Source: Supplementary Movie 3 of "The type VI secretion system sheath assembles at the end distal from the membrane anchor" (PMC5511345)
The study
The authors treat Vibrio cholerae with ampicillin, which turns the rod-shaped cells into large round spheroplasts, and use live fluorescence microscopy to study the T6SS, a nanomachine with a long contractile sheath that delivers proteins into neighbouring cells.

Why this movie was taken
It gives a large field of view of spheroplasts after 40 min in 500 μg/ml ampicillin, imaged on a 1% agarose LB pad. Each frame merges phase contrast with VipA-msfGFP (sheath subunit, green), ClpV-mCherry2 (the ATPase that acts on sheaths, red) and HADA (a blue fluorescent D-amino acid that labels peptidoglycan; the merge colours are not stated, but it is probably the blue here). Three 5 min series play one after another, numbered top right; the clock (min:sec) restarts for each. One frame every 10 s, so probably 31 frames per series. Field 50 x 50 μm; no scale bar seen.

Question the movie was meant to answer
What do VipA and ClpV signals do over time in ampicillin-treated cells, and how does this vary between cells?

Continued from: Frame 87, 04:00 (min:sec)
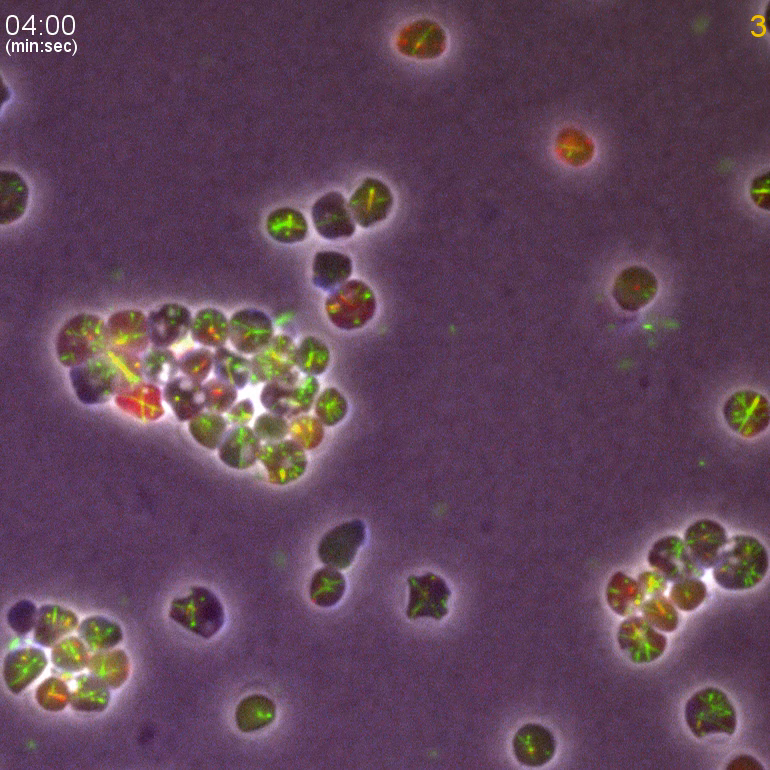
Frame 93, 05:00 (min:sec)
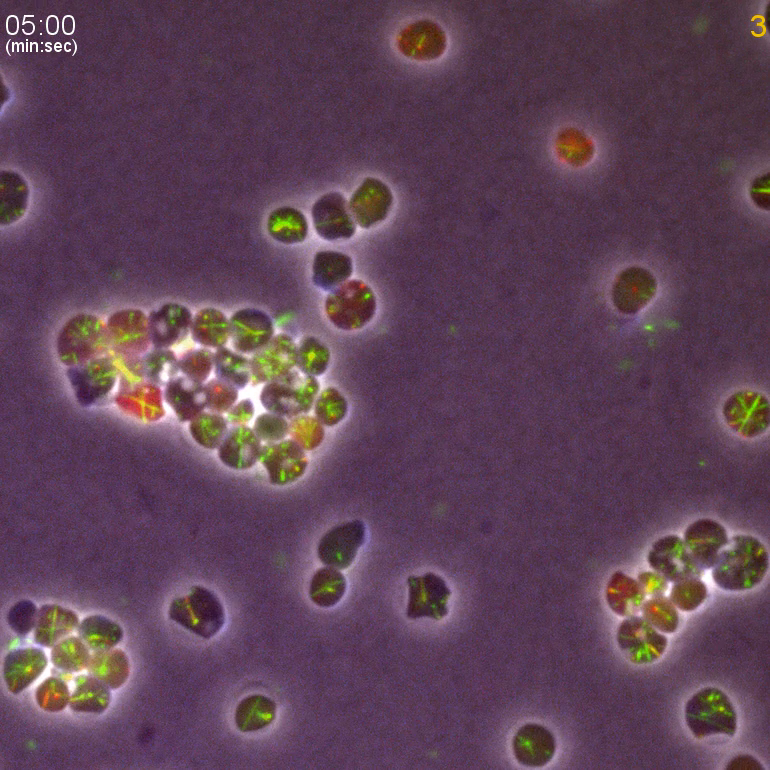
Cleared spheroplasts build new sheaths within a minute as the last series ends. The isolated cell that had lost its long sheath grows another from its edge: a stub at about 04:10 becomes a sheath of about 2.4 μm, spanning the cell, by 04:40-04:50. Growth across the cell thus takes roughly 40 s. Its diffuse VipA dims again meanwhile, so the new sheath probably reuses released subunits.

At the large cluster's lower edge, the small cell with the thick ClpV-coated mass concentrates ClpV on its VipA around 04:20-04:30 and then shows a fan of thin sheaths by 05:00. The two small ClpV-rich cells inside the cluster reduce their ClpV-marked rods to spots. The right cell of the trio above the cluster breaks up its ClpV-marked rod over the minute, leaving spots, and a ClpV-rich round cell below it does the same between 04:20 and 04:40. The pear-shaped cell regains a small VipA focus from about 04:40.

An isolated ClpV-rich cell that has held a long sheath suddenly shows a short rod and a separate piece at 05:00, a probable contraction, so some persistent sheaths can still fire. The cluster's ClpV-rich edge cell keeps its crossing sheaths to the end, and VipA fragments from the burst cell largely persist, consistent with disassembly needing both a susceptible sheath and active ClpV. The concave, many-cornered cell carries a sheath running from corner to corner.

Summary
Ampicillin-weakened V. cholerae cells keep cycling their T6SS after losing rod shape. VipA (with VipB) assembles a long, extended sheath, contraction fires the inner tube, and ClpV returns subunits to a soluble pool for reuse. In series 1, one round cell built a star of sheaths by 01:00, gained ClpV by 01:30 and was almost cleared by 02:00, its diffuse VipA falling and partly recovering. Series 2 was filmed at the same time as series 1 in a neighbouring, overlapping field, so cells in the shared strip count once. There a small oval cell fired and rebuilt sheaths repeatedly at both ends. In series 3, one sheath shortened from about 2.4 to 1.5 μm between 02:40 and 03:00, was cleared by 03:40, and a new one spanned the cell by 04:50 after about 40 s of growth. Many sheaths spanned most of the enlarged cell, so cell size probably sets their length. One cell burst between 03:40 and 03:50 of series 3, leaving VipA pieces. The firing stroke is too fast to see; it is inferred from shortening between frames.

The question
VipA alternates between diffuse signal and sheaths, while ClpV is often diffuse but gathers on short, probably contracted rods before they disappear, sometimes about a minute after shortening. Cells are out of step and differ in sheath number, waiting time, clearance time and ClpV level. The movie answers this clearly in kind, but only partly in numbers: 10 s intervals miss contraction, focus can hide sheaths, overlapping sheaths blur cycle times, and probable VipA bleaching dims later frames and makes ClpV look relatively stronger. Best evidence is series 1 from 00:00 to 02:00, series 2 from 01:00 to 03:00 and series 3 from 02:40 to 05:00. This movie has no untreated rods (a companion movie shows a few), so it cannot show whether ampicillin changes the rates.

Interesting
1. Some spheroplasts are angular: one in the left trio of series 1 turns squarish within two minutes, and an isolated cell in series 3 is concave and many-cornered from the start, with a sheath running corner to corner. Sheaths may push out a soft envelope, but in similar spheres condensed periplasm pushes the cytoplasm aside (PMC4401780), and turgor loss is possible. Confidence is low. A vipA mutant, a membrane dye and osmotic shifts would separate these.

2. Some ClpV-rich cells keep long sheaths for five minutes. The persistence is clear. Extended sheaths are stable in the presence of ClpV (PMC5797969), so firing may simply be delayed, and one such sheath probably fired at 05:00 of series 3. Another cell's crossing sheaths change as little as lysed fragments, so it may be short of energy or dying. Non-contractile VipA and a viability dye could test this.

3. Pale round areas lie inside or between some cells, notably in series 3's large cluster. They may be condensed periplasm, as seen in other V. cholerae spheres (PMC4401780), and could restrict where sheaths anchor. A dumbbell pair in series 2 has a sheath through its neck, suggesting one shared cytoplasm. Confidence is moderate for both structures, low for an effect on sheaths. A membrane dye, a periplasmic marker and labelled baseplates would test this.

